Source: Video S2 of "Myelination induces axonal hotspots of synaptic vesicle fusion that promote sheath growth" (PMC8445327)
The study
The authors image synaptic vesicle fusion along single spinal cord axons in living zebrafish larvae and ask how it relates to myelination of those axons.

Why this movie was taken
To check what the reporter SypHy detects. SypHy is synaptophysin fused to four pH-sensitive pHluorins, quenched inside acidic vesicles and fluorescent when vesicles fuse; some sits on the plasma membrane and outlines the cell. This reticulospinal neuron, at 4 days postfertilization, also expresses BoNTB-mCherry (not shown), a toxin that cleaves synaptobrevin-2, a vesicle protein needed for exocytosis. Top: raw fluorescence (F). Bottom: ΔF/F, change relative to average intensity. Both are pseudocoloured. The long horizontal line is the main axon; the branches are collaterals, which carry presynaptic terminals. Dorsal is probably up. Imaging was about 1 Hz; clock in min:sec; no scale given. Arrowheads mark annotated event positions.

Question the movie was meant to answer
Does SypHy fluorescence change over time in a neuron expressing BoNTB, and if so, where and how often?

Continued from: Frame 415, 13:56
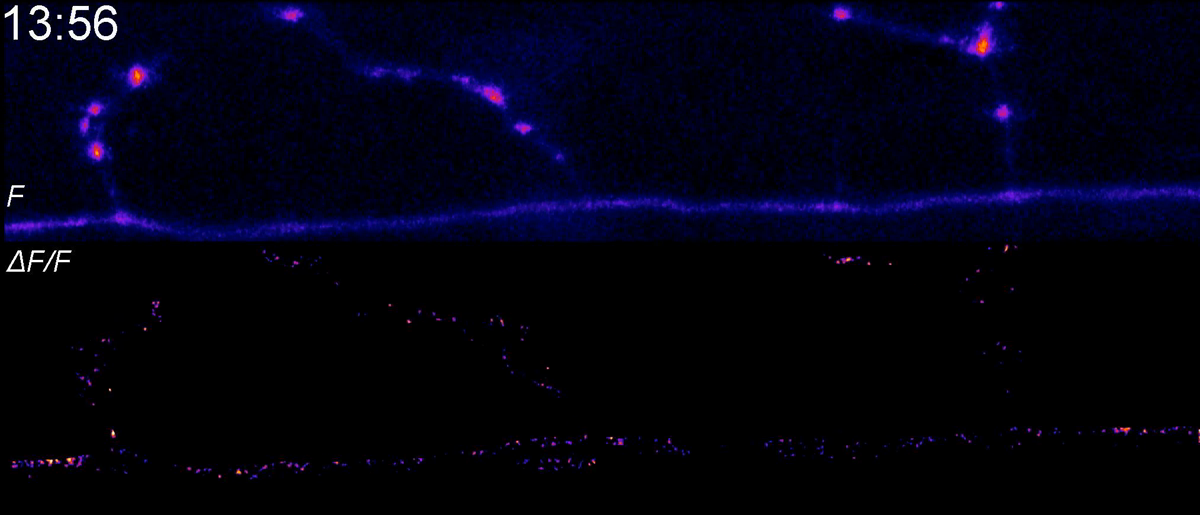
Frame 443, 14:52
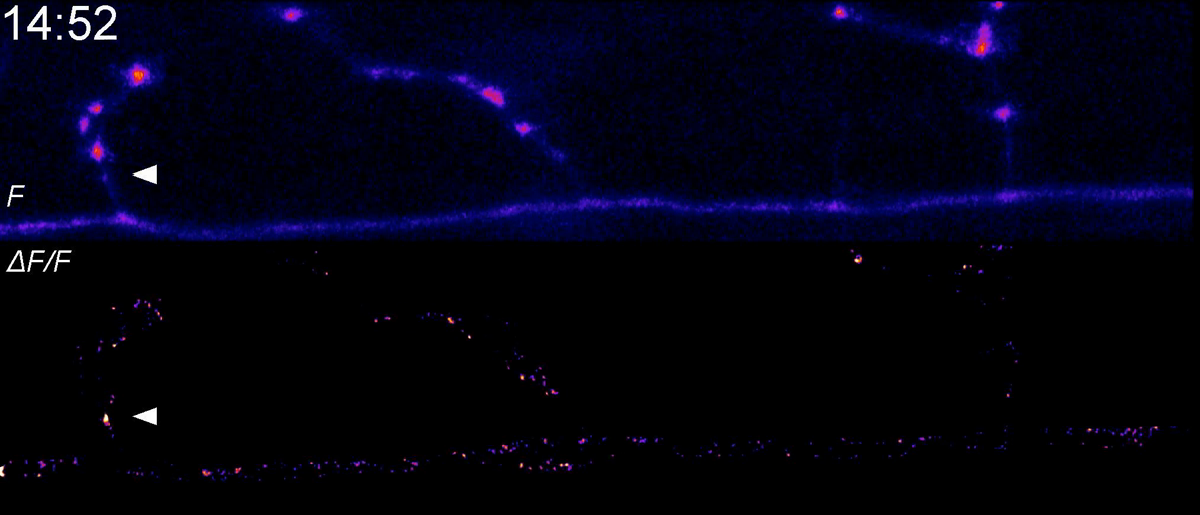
The neuron now shows its first marked event, a local SypHy gain on the leftmost collateral just below its lowest bouton. Shortly before, at 13:58, several collaterals smear and break up in raw SypHy for one time point, with sudden ΔF/F along their edges, and are largely restored by 14:00. That is tissue moving during a scan, probably a twitch, and says nothing direct about this neuron's release.

The marked site is speckle at 14:06, a compact ΔF/F spot at 14:14 and stronger and marked from 14:18. By 14:34 the spot lies a short way down the stem toward the main axon, where it stays through 14:52, and a small raw SypHy punctum is visible there too. The neighbouring bouton is little changed.

The onset, over a few seconds, could be a fusion that escaped BoNTB through residual synaptobrevin-2 or a toxin-resistant SNARE. The lack of decay over about 40 seconds does not exclude this, because marked events in the toxin-free companion movie can stay bright that long. The early shift of a still compact spot suggests an object moving: a freshly internalised, still-neutral endosome or a SypHy carrier leaving the bouton. One ambiguous event in nearly 15 minutes still fits strongly reduced fusion, although the neuron's firing is unknown.

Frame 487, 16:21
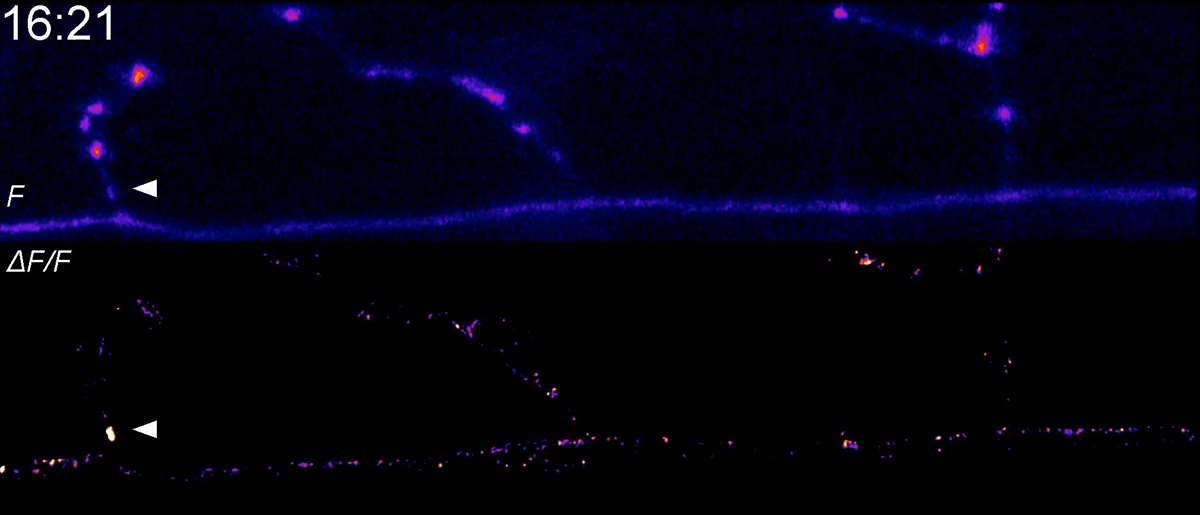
The neuron keeps its marked SypHy gain as a compact punctum that travels down the leftmost collateral's stem toward the main axon. The spot stays almost in place from 14:52 to 15:51, moves slightly toward the axon by 16:07, and by 16:21 lies clearly closer to the branch point. The raw punctum shifts with it, while the boutons above and the junction below hold position, so displacement of the whole branch explains this poorly.

SypHy left on the surface after fusion should spread or fade where it was exposed. A punctum that stays compact for two minutes and moves is instead probably an incompletely acidified endosome or vesicle cluster, pausing and then perhaps pulled by dynein. This does not settle how it arose: bright puncta in the toxin-free companion neuron also persist, and some seem to change position along its axon, so a fusion followed by uptake into a moving endosome remains possible. A second, separate fusion lower on the stem is less likely, since the upper spot disappears.

Two other sites gain ΔF/F without a mark: the base of the short collateral, fluctuating from about 15:34, and the side branch of the rightmost collateral beside its end swelling. Their raw SypHy shows no clear step. Clear fusion is still absent, consistent with synaptobrevin-2 cleavage, though firing remains unknown.

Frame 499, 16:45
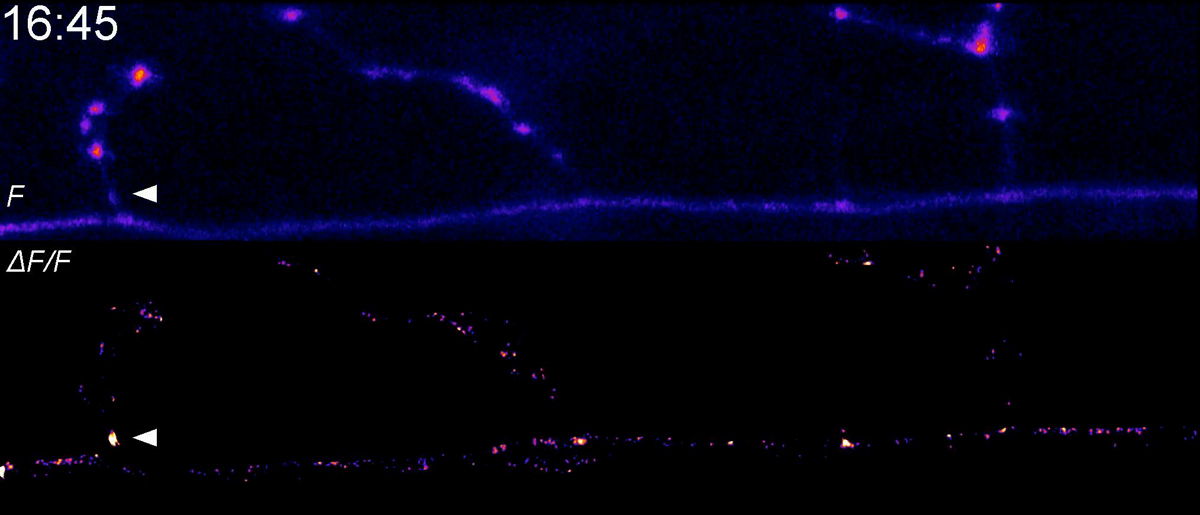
The neuron's marked SypHy punctum is still creeping down the leftmost collateral's stem, and has not yet merged with the main axon. It moves only slightly closer to the branch point over these 24 seconds, dims briefly around 16:29 and recovers by 16:33. This is not the steady decline expected as fused SypHy is retrieved and reacidified. The arrowhead advances with the spot, so the annotation follows a moving object, which supports a carrier over repeated fusion. A near-neutral endosome moving along microtubules, with frequent pauses or changes of motor engagement, would explain this slow, saltatory progress, although the motors and the compartment's pH are not shown.

The base of the short collateral stays raised, varying in strength and spread. It has no arrowhead, and a stalled carrier or local focus change is more likely than release. Raw SypHy in the large boutons remains steady, so moving reporter coexists with no clear fusion. This fits synaptobrevin-2 cleavage blocking exocytosis while sparing transport, but firing is still unknown.

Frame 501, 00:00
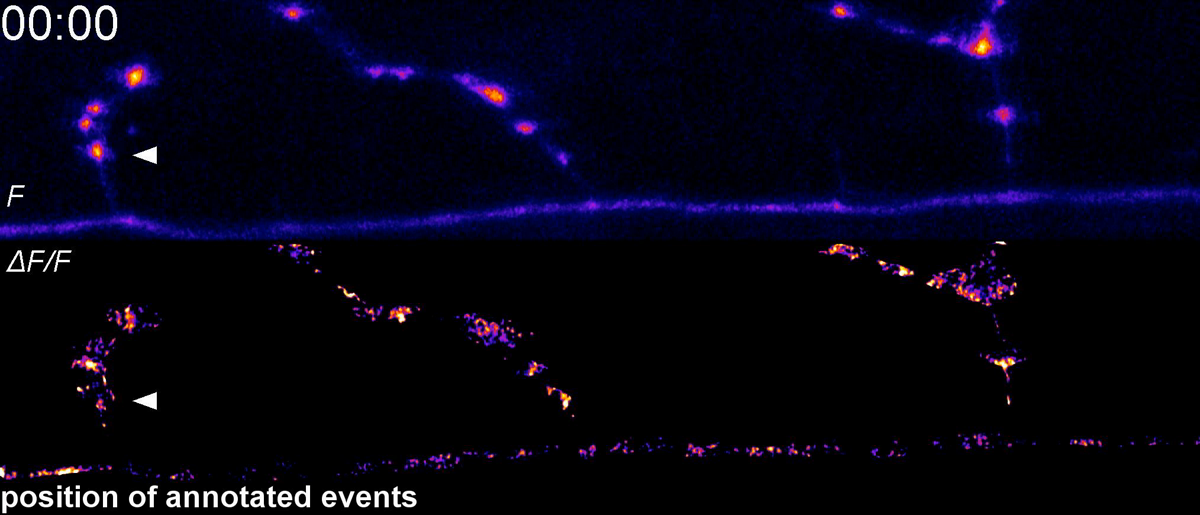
The neuron ends the recording at 16:47 with its SypHy punctum still bright on the leftmost collateral's stem, just short of the main axon. The clock reset then returns to the opening state to summarise positions, so the apparent change is not a new response. A single arrowhead remains, beside that collateral's lowest bouton: one annotated event in nearly 17 minutes, in the field seen here. The toxin-free companion movie marks nine sites in about 16 minutes, on collaterals and main axon, although its field and brightness differ.

That position places the event's origin at or next to a presumed bouton. Fusion there, followed by transport of a still-neutral endosome, is possible, and so is a carrier that simply left the bouton; this movie does not separate them. The contrast with the companion neuron fits synaptobrevin-2 cleavage, and tetanus toxin, which also blocks vesicle release, likewise reduces SypHy events in reticulospinal collaterals (PMC4906267). One neuron of each kind cannot exclude that this one fired less.

Set against the opening, collateral boutons end about a quarter to half dimmer, most clearly the middle branch's largest, while the main axon fades less. Bleaching or focus drift is likely, and gradual SypHy loss possible.

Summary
In this reticulospinal neuron, action potentials would normally let calcium into boutons, and synaptobrevin-2 would pair with syntaxin and SNAP-25 to fuse vesicles. Fusion exposes SypHy to neutral pH, and retrieval and reacidification then quench it. BoNTB cleaves synaptobrevin-2, so vesicles should gather at boutons but rarely fuse.

The neuron showed no marked event for about 14 minutes, but its reporter was not still. Unmarked puncta moved outward into the middle collateral (02:47–02:55, again from 03:42) and down the leftmost stem toward the axon (03:40–04:00). Abrupt changes at 01:02 and 13:58 were tissue movement during single scans. One unmarked gain sat at the base of the leftmost collateral from about 10:00 to 13:50.

The only annotated event appeared on that collateral at 14:14–14:18, just below its lowest bouton. The SypHy punctum stayed bright, paused in the stem, then crept toward the main axon until 16:47. A moving, near-neutral endosome fits its travel; whether a fusion produced it is open. Meanwhile boutons dimmed gradually, by about a quarter to half.

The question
Yes, SypHy changes, but annotated events are very rare: one site in nearly 17 minutes in this field, beside the leftmost collateral's lowest bouton; 14:14–14:34 show its onset and 14:52–16:45 its travel. None is marked along the main axon. The toxin-free companion movie marks nine sites in about 16 minutes, including the main axon, and its clearest events step up within one time point.

This contrast supports SypHy events depending on synaptobrevin-2, as do other zebrafish experiments in which BoNT/B suppressed SypHy exocytosis hotspots (PMC6739339). It is one neuron of each kind, with different fields, and this neuron's firing is unknown. The moving puncta also warn that not every local SypHy gain is fusion.

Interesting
1. SypHy puncta travel both ways along collaterals despite the toxin. An unmarked spot covered much of the leftmost stem in about 20 seconds (03:40–04:00), whereas the marked punctum took over two minutes on a similar path, mostly paused (14:14–16:47). I am confident the marked one moves, and fairly confident of the faint ones, but unsure what they are. Imaging with Rab5, Rab7 or LysoTracker, and perturbing kinesin or dynein, would test this.

2. SypHy stays raised at the leftmost collateral's base for more than three minutes, then splits and shrinks (09:59–13:56). Branch points may hold up carriers while motors are selected. My confidence is low, because the stem may have shifted. Volumetric imaging with a membrane marker and a microtubule label could separate these.

3. Boutons, especially the largest on the middle collateral, dim more than the main axon (00:00 against 13:56). Bleached axonal SypHy may be replenished by lateral diffusion, or boutons may lose SypHy or drift from focus. In the companion movie the main axon also fades visibly, so this pattern may not be general. Varying light dose, taking z-stacks and measuring FRAP would help, as would alkalinising vesicles with ammonium chloride to reveal total SypHy.

